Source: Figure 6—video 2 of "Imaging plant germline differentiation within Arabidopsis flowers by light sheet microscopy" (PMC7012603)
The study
The authors set up light sheet microscopy of living Arabidopsis thaliana floral buds, detached and embedded in low melting point agarose medium, to follow germline cells inside the flower over hours to days.

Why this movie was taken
It illustrates the use of the method for following the location and timing of proteins. It films pollen mother cells (PMCs, the male cells that go through meiosis, located in the anthers) and surrounding tissue, from a pre-meiotic stage. No mutant phenotype or drug treatment is being tested. Magenta is PCNA:TagRFP, a nuclear replication protein whose pattern within the nucleus (diffuse or in foci) is used to monitor S-phase. Green is ASY1:eYFP, a meiotic protein that associates with chromosome axes in prophase I. Single panel, both colours merged. Images were taken every 15 min with a 10x objective; the printed clock runs from 0 to 960 min. Scale bar 10 µm. Whether frames are single planes or projections is not stated.

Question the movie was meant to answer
How do the brightness and distribution of each marker change over time in these cells, and how are the two timed relative to each other?

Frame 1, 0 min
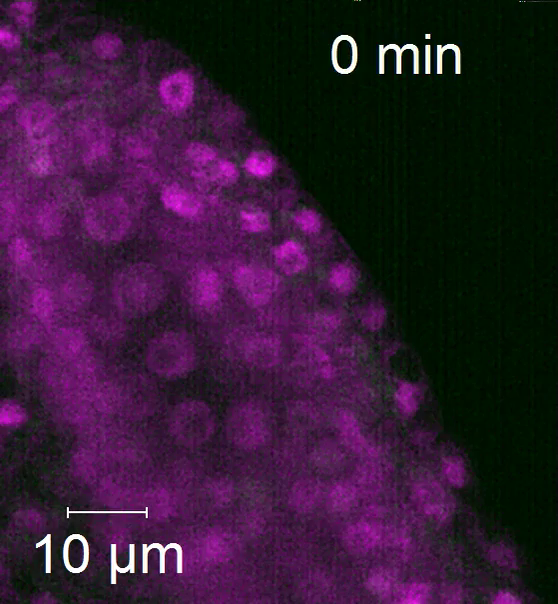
The anther lobe holds a central column of pollen mother cells (PMCs) wrapped in somatic wall layers: epidermis outermost, then endothecium, middle layer and the nourishing tapetum. PMCs copy their DNA once in a long premeiotic S-phase, then enter prophase I, when sister chromatids become organised along protein axes. PCNA, the sliding clamp that holds polymerases on DNA, spreads through the nucleoplasm outside S-phase and gathers into foci at replication sites, most obviously late in S. ASY1 is a meiosis-specific HORMA-domain protein that loads onto the axes and supports pairing and recombination. Following both in the same cells asks whether ASY1 appears during replication or only after it.

At this point the inner cells look pre-meiotic. Several large round nuclei, about 6 µm across and probably those of PMCs, carry weak, fairly even PCNA without convincing foci; some have a darker centre, probably the nucleolus, which excludes PCNA. ASY1 is not distinguishable from background, so the axis programme has not visibly begun. Smaller nuclei near the anther surface hold brighter PCNA, as expected of somatic wall cells still cycling, though greater imaging depth may also dim the inner nuclei. One frame of diffuse PCNA cannot separate G1 from early S or G2.

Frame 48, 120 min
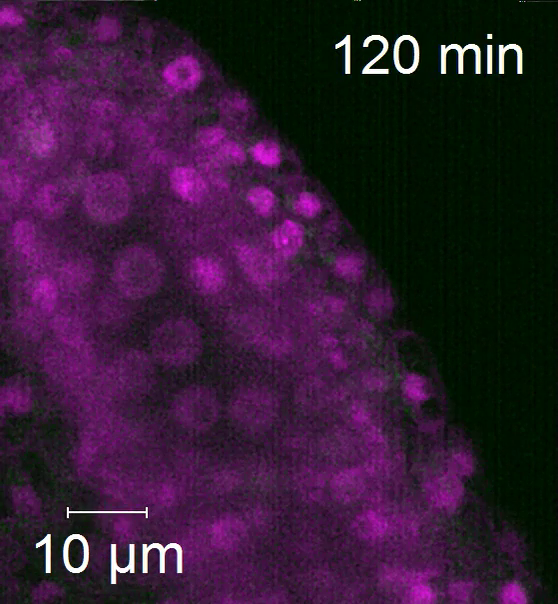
The pollen mother cells stay in the same pre-meiotic state for these two hours. Their large round nuclei keep weak, fairly even PCNA around a darker centre, with no lasting foci. ASY1 stays at the limit of detection: the two uppermost nuclei stand very slightly above their surroundings from about 75 min, but the level does not yet climb, and lower PMCs show almost nothing. The replication clamp is therefore present but not visibly concentrated at late-replicating sites, and the axis programme is at most just beginning. This fits G1, a long early S-phase or G2, and only a later change in PCNA pattern would separate them.

The clearest change is in one somatic wall cell just beneath the surface. Its PCNA shifts from an uneven shell around the probable nucleolus to a patchier pattern from about 90 min, with one or two small bright spots at 120 min. That cell may be advancing through its own mitotic S-phase, although a slight shift in focus could also reveal such spots. Its neighbours keep their nuclear PCNA, so wall cells appear to cycle independently of the PMCs.

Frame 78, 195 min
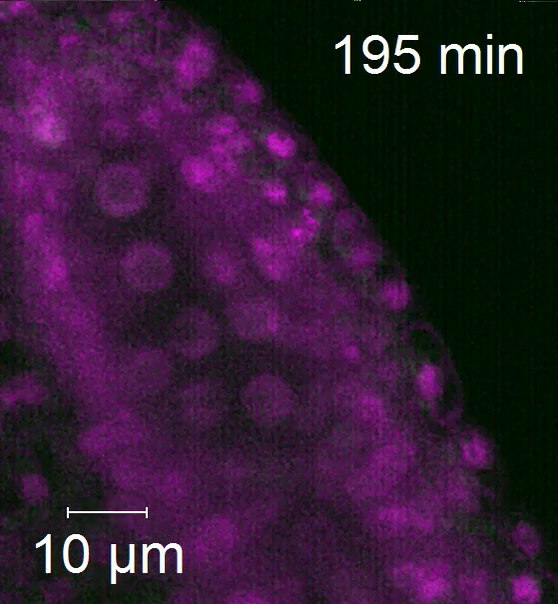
The pollen mother cells probably begin to accumulate ASY1 around now, before any sign of late replication. The signal is faint and diffuse, clearest in the two uppermost nuclei, and the average over five PMCs edges up from about 135 min onward by roughly half by 195 min. PCNA in the same nuclei does not rise and wall nuclei gain no ASY1, so bleed from the PCNA channel does not explain it. PCNA is still weak and fairly even, clearest as a shell around the probable nucleolus in the uppermost cell. With no foci after more than three hours, these cells have not visibly entered late S-phase, but the even pattern still cannot separate G1, early S and G2.

The somatic wall cell noted earlier changes most. Its bright spot was not steady: it faded around 150–165 min, then several compact PCNA spots stood out by 180–195 min as the rest of the nucleus dimmed. That redistribution fits clamps gathering at late-replicating, probably heterochromatic, DNA in a mitotic S-phase. The whole tissue has shifted by about 2 µm and some nuclei have lost sharpness, so a changing focal plane may account for part of the flicker. Neighbouring wall nuclei lack comparable spots, which supports asynchronous cycling in the wall.

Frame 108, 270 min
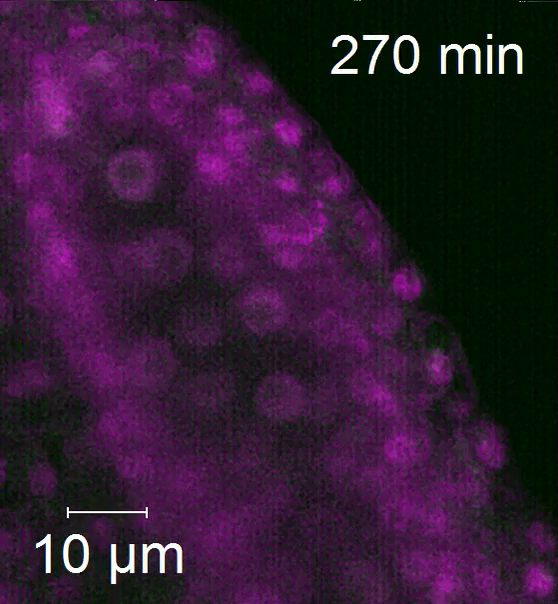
The pollen mother cells keep building up ASY1 while showing no replication foci, so visible late S-phase has not begun in them after four and a half hours. The uppermost nucleus is now clearly paler: its diffuse ASY1 has climbed steadily through 210, 240 and 270 min, and the second PMC and the mid-column one carry a fainter even signal. The steady rise over several time points argues against a simple focus change. The protein fills the nucleus without axis-like threads, so it is probably a nucleoplasmic pool. PCNA in these cells stays fairly even around the probable nucleolus and does not rise with ASY1.

The somatic wall cell keeps its compact PCNA spots from 195 to 255 min, mostly along one side of its nucleus. This persistence makes late replication more likely than focus flicker, with clamps probably working at peripheral heterochromatin. By 270 min the spots give way to a faint, uneven arc. The clamps may be unloading as S-phase ends, but nearby nuclei also dim, so loss of focus remains possible.

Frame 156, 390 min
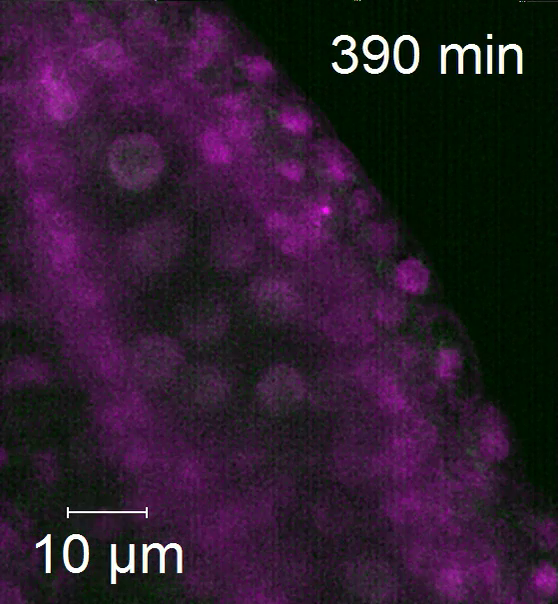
The pollen mother cells now hold ASY1 along much of the column. The uppermost nucleus remains strongest, about half as bright again as at 270 min, and several others have become distinctly paler, including the mid-column cell and those lower down; wall nuclei have not. The signal is diffuse, without threads, so the protein is probably a nucleoplasmic pool not yet loaded visibly onto axes. PCNA remains even, with no foci, and keeps its level in the uppermost nucleus, so ASY1 appears before any visible late S-phase pattern. That nucleus stays about 6 µm across, so the gain in ASY1 is not simply a larger section through it.

The somatic wall cell had not clearly finished S-phase: its arc persists to 300 min, then one compact PCNA spot dominates from 315 min, dimming briefly at 345. It may mark the last replicating heterochromatin, although its long persistence also allows a non-replicative aggregate.

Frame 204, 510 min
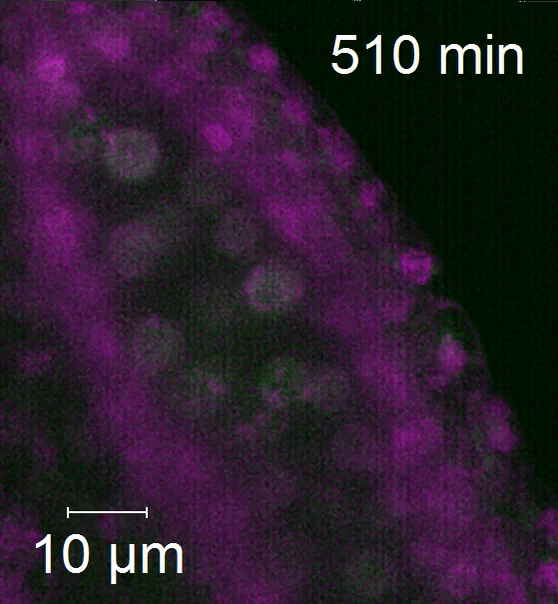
The pollen mother cells are moving through late premeiotic S-phase while ASY1 keeps building up. The uppermost one is first: its PCNA shell becomes grainy from about 420 min, compact spots stand out at 450 min, fewer and more central ones remain at 465–480, and by 510 min only its edge still holds some. Clamps probably gathered at late-replicating heterochromatin and then dispersed, although focus could hide some spots. ASY1 was already diffuse in this nucleus before the foci and strengthens through them, so ASY1 accumulation begins before replication ends.

The other PMCs follow unevenly. The mid-column nucleus, gaining ASY1, shows small peripheral PCNA spots from about 480 min. Two lower ones break into clear compact spots by 495–510 min, and a PMC emerging at the tip of the column shows edge spots at the same time. ASY1 itself stays even across these nuclei, with no continuous axes; their speckled look comes from PCNA gathering into spots. Several neighbours, such as the second uppermost PMC, keep even PCNA, so replication timing already differs between cells of one lobe.

The wall cell's compact PCNA spot vanishes by 405 min and does not return, consistent with the end of S-phase or loss from focus.

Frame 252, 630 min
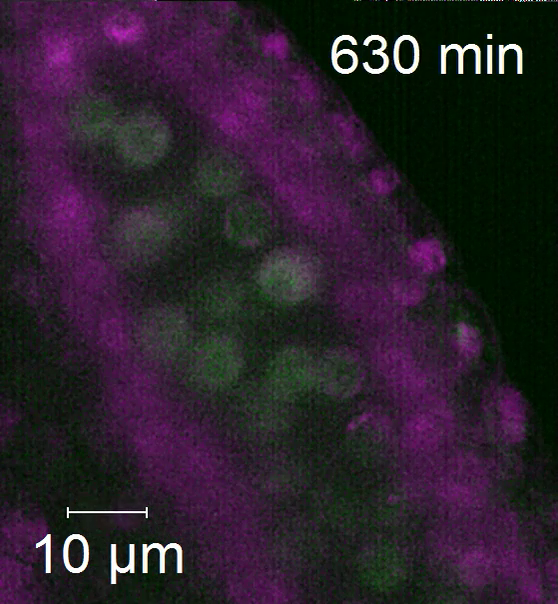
The pollen mother cells pass through late premeiotic S-phase one after another, in no simple order along the column, while ASY1 builds up in all of them. The two lower PMCs keep compact PCNA spots until about 540–555 min and the mid-column one shows its clearest spots at 525–540. The PMC beside the inner wall carries spots from about 510 to 570. The second uppermost PMC, even until now, breaks into several spots from 540 to 600 min, and a PMC beside the opposite wall does so over the same hour. By 630 min these have evened out, while two further cells, one just below that last PMC and one lower beside the wall, are starting to gather PCNA at their edges. Each nucleus therefore holds visible foci for only about an hour, probably as clamps finish and unload from the last heterochromatin.

ASY1 grows by more than half between 480 and 600 min on average and now dominates in several lower nuclei, whose weaker PCNA may reflect falling levels or simply dispersal. It remains diffuse, without threads, and is about as strong in cells still showing foci as in some that have finished. The surrounding wall layers gain no comparable ASY1, as expected of a meiotic protein.

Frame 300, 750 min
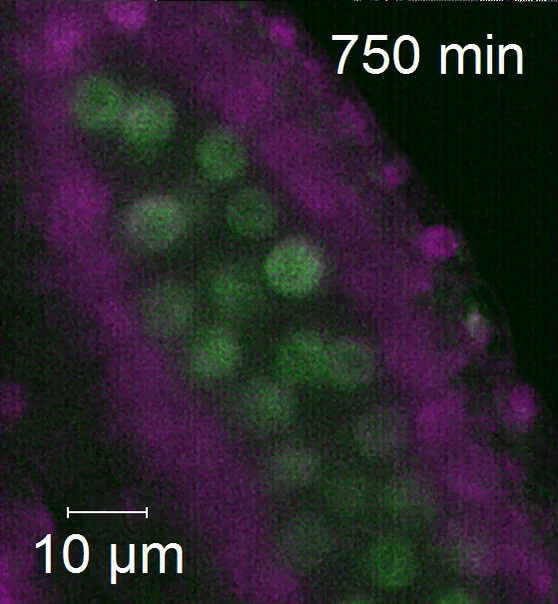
The last visible pollen mother cells finish late premeiotic S-phase, and ASY1 becomes the dominant nuclear signal along the column. An upper PMC beside the wall gathers PCNA at its lower edge, most clearly at 645 min, keeps a trace at 690 and is even by about 705–720. The cell further down beside the wall carries an arc of spots from 615 to 675 min and has lost it by 690. A third nucleus, one of a lower pair, shows a ring of large PCNA spots from 660 min, strongest at 675–705, then one or two until 735 and none by 750. This is what unloading clamps would produce as the last heterochromatin is copied. Across the column, foci have run from about 450 to 735 min although each cell shows them for only about an hour, so the PMCs replicate well out of step.

These late nuclei already held diffuse ASY1 during their foci, which again supports accumulation before replication ends. ASY1 rises in most PMCs as a smooth nuclear fill, with no step as a cell's foci disappear. I see no axis threads, so prophase I axes are not yet visible. The wall keeps its PCNA without a comparable ASY1 rise.

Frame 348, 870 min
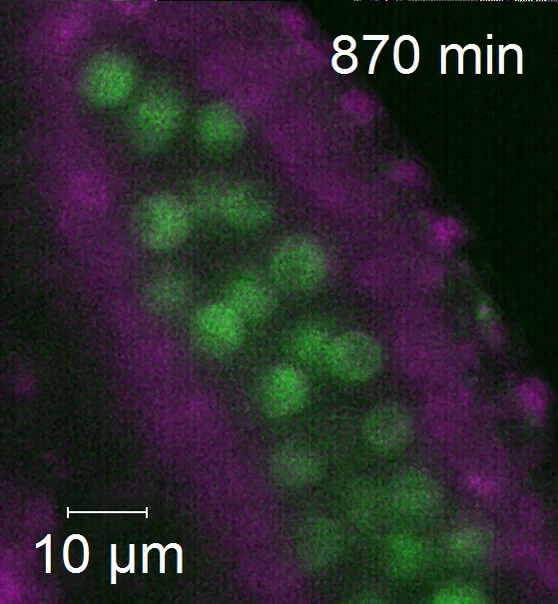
The pollen mother cells have probably passed into G2, still accumulating ASY1 with no replication left to see. No PCNA foci return in any PMC, so those lost by about 735–750 min were probably the last of premeiotic S-phase in view. The rise in ASY1 is gradual and spreads along the column: the tip nucleus strengthens from about 810 min, and weak lower ones roughly double between 750 and 870 yet remain dimmer than their neighbours. Several pale nuclei, including the one beside the inner wall, shift toward ASY1 as their PCNA share falls. Wall PCNA has also faded steadily, so bleaching or a general decline can account for much of that fall.

The bright mid-column nucleus peaks at 825 min, with ASY1 concentrated toward one side, then by 870 has lost about half its signal and looks flat. Its PCNA brightens and dims at the same moments. Because both markers move together while the tissue shifts, a new optical section explains this better than ASY1 loss. No axis threads are resolved. In other Arabidopsis work, wild-type meiocytes in late G2 already show ASY1 foci and short stretches (PMC6996576, PMC4504720), so the diffuse signal here fits an earlier stage, or fine axes that escape this objective.

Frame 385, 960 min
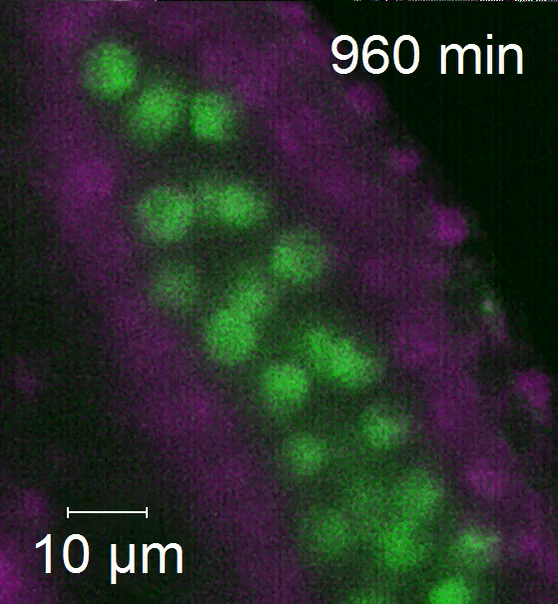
The pollen mother cells end the movie still accumulating ASY1, probably in G2. The rise is gradual and uneven: the top nuclei and several weak lower ones strengthen, while the PMC beside the inner wall gains only slowly and stays dim. The paler PMC above it keeps a mixed signal, so PCNA persists there as a diffuse pool. No replication foci return, strengthening the case that premeiotic S-phase is over in the cells in view. Premeiotic G2 has been estimated at about seven hours in Arabidopsis (PMC4203904). The uppermost PMC, whose foci ended near 510 min, could therefore be close to leptotene, while cells that finished at 690–735 min should still be well inside G2.

The mid-column nucleus that had dimmed brightens and fills in again by 900–915 min, supporting a changed optical section over ASY1 loss. Other nuclei are briefly brighter on one side, but this flickers between time points and cannot be read as nucleolar movement or axis assembly.

Across the column, diffuse ASY1 rises first (from about 135–270 min in the uppermost cells), late-replication PCNA foci follow (about 450–735), and ASY1 continues rising afterwards. Axis threads are never resolved, so loading onto chromosomes remains unshown here.

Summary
Pollen mother cells (PMCs) copy their DNA once before meiosis, then build protein axes along their chromosomes. PCNA, the replication clamp, gathers into foci at late-replicating DNA, while ASY1 is the meiotic axis protein. From 0 to about 120 min the PMCs stay pre-meiotic, with weak, even PCNA and ASY1 at the limit of detection. Diffuse nuclear ASY1 then rises, first in the uppermost cells (about 135–270 min) and along much of the column by 390 min. Compact PCNA foci follow in different PMCs between about 450 and 735 min, lasting roughly an hour in each, then disperse, probably as clamps unload from the last replicated heterochromatin. ASY1 rises throughout and becomes the main signal in most PMCs by 750–960 min, while PCNA weakens in PMCs and wall alike. The cells probably end in G2, the earliest perhaps near leptotene; axis threads are never resolved. The wall layers retain PCNA without a comparable ASY1 rise, consistent with a meiosis-specific programme confined to the PMCs. One wall cell forms PCNA spots, clearest from about 180 to 390 min, probably during its own mitotic S-phase.

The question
The movie answers the question partly. PMC ASY1 goes from barely detectable (0–120 min) to faint (195–270), pale and diffuse (390–510), then strong (750–960). Its average roughly doubles every three hours from 240 to 840 min, with no step when foci end. PCNA distribution goes from even, through transient foci (about 450–735), back to diffuse; ASY1 stays diffuse. On timing, ASY1 appears before late-replication foci: the uppermost PMC holds it for hours before its foci at 450–495 min, and all the PMCs measured at their foci already carry some. S-phase onset is not visible, since early-S PCNA dots are only slightly brighter than the even pattern (PMC4945867), so whether ASY1 precedes replication is unknown. PMC nuclear PCNA falls by more than half over the movie, but wall nuclei fall by about a third to over a half, so bleaching or general decline may explain much of it. Focus shifts and 10x resolution limit the reading of axis loading.

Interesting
1. PMCs in one lobe show foci spread over almost five hours, although each cell shows them for only about an hour and neighbours can differ by two hours or more. EdU labelling found all or none of the meiocytes in an anther chamber labelled, and was read as synchrony (PMC4203904). Late replication may be less tightly coordinated than such labelling suggests. Moderately sure, since focus can hide foci. Test: track whole nuclei in 3D with short EdU pulses, and compare stagger before and after cytoplasmic channels widen.

2. ASY1 builds up for roughly twelve hours without visible threads. PMCs may stock a soluble nuclear pool before axes load it; loading is known to need phosphorylation of ASY1 by CDKA;1 (PMC6996576). Fine axes may instead be unresolved. Confident about accumulation, unsure about loading. Test: high-resolution imaging with an axis marker such as ASY3 or REC8, plus photobleaching recovery to measure mobility.

3. ASY1 keeps rising smoothly through the end of each cell's foci, and cells differ severalfold in ASY1 while showing foci. Accumulation may therefore follow a meiotic-entry timer rather than completion of replication. Low to moderate confidence, because depth changes brightness. Test: delay premeiotic replication and ask whether ASY1 still rises on schedule.

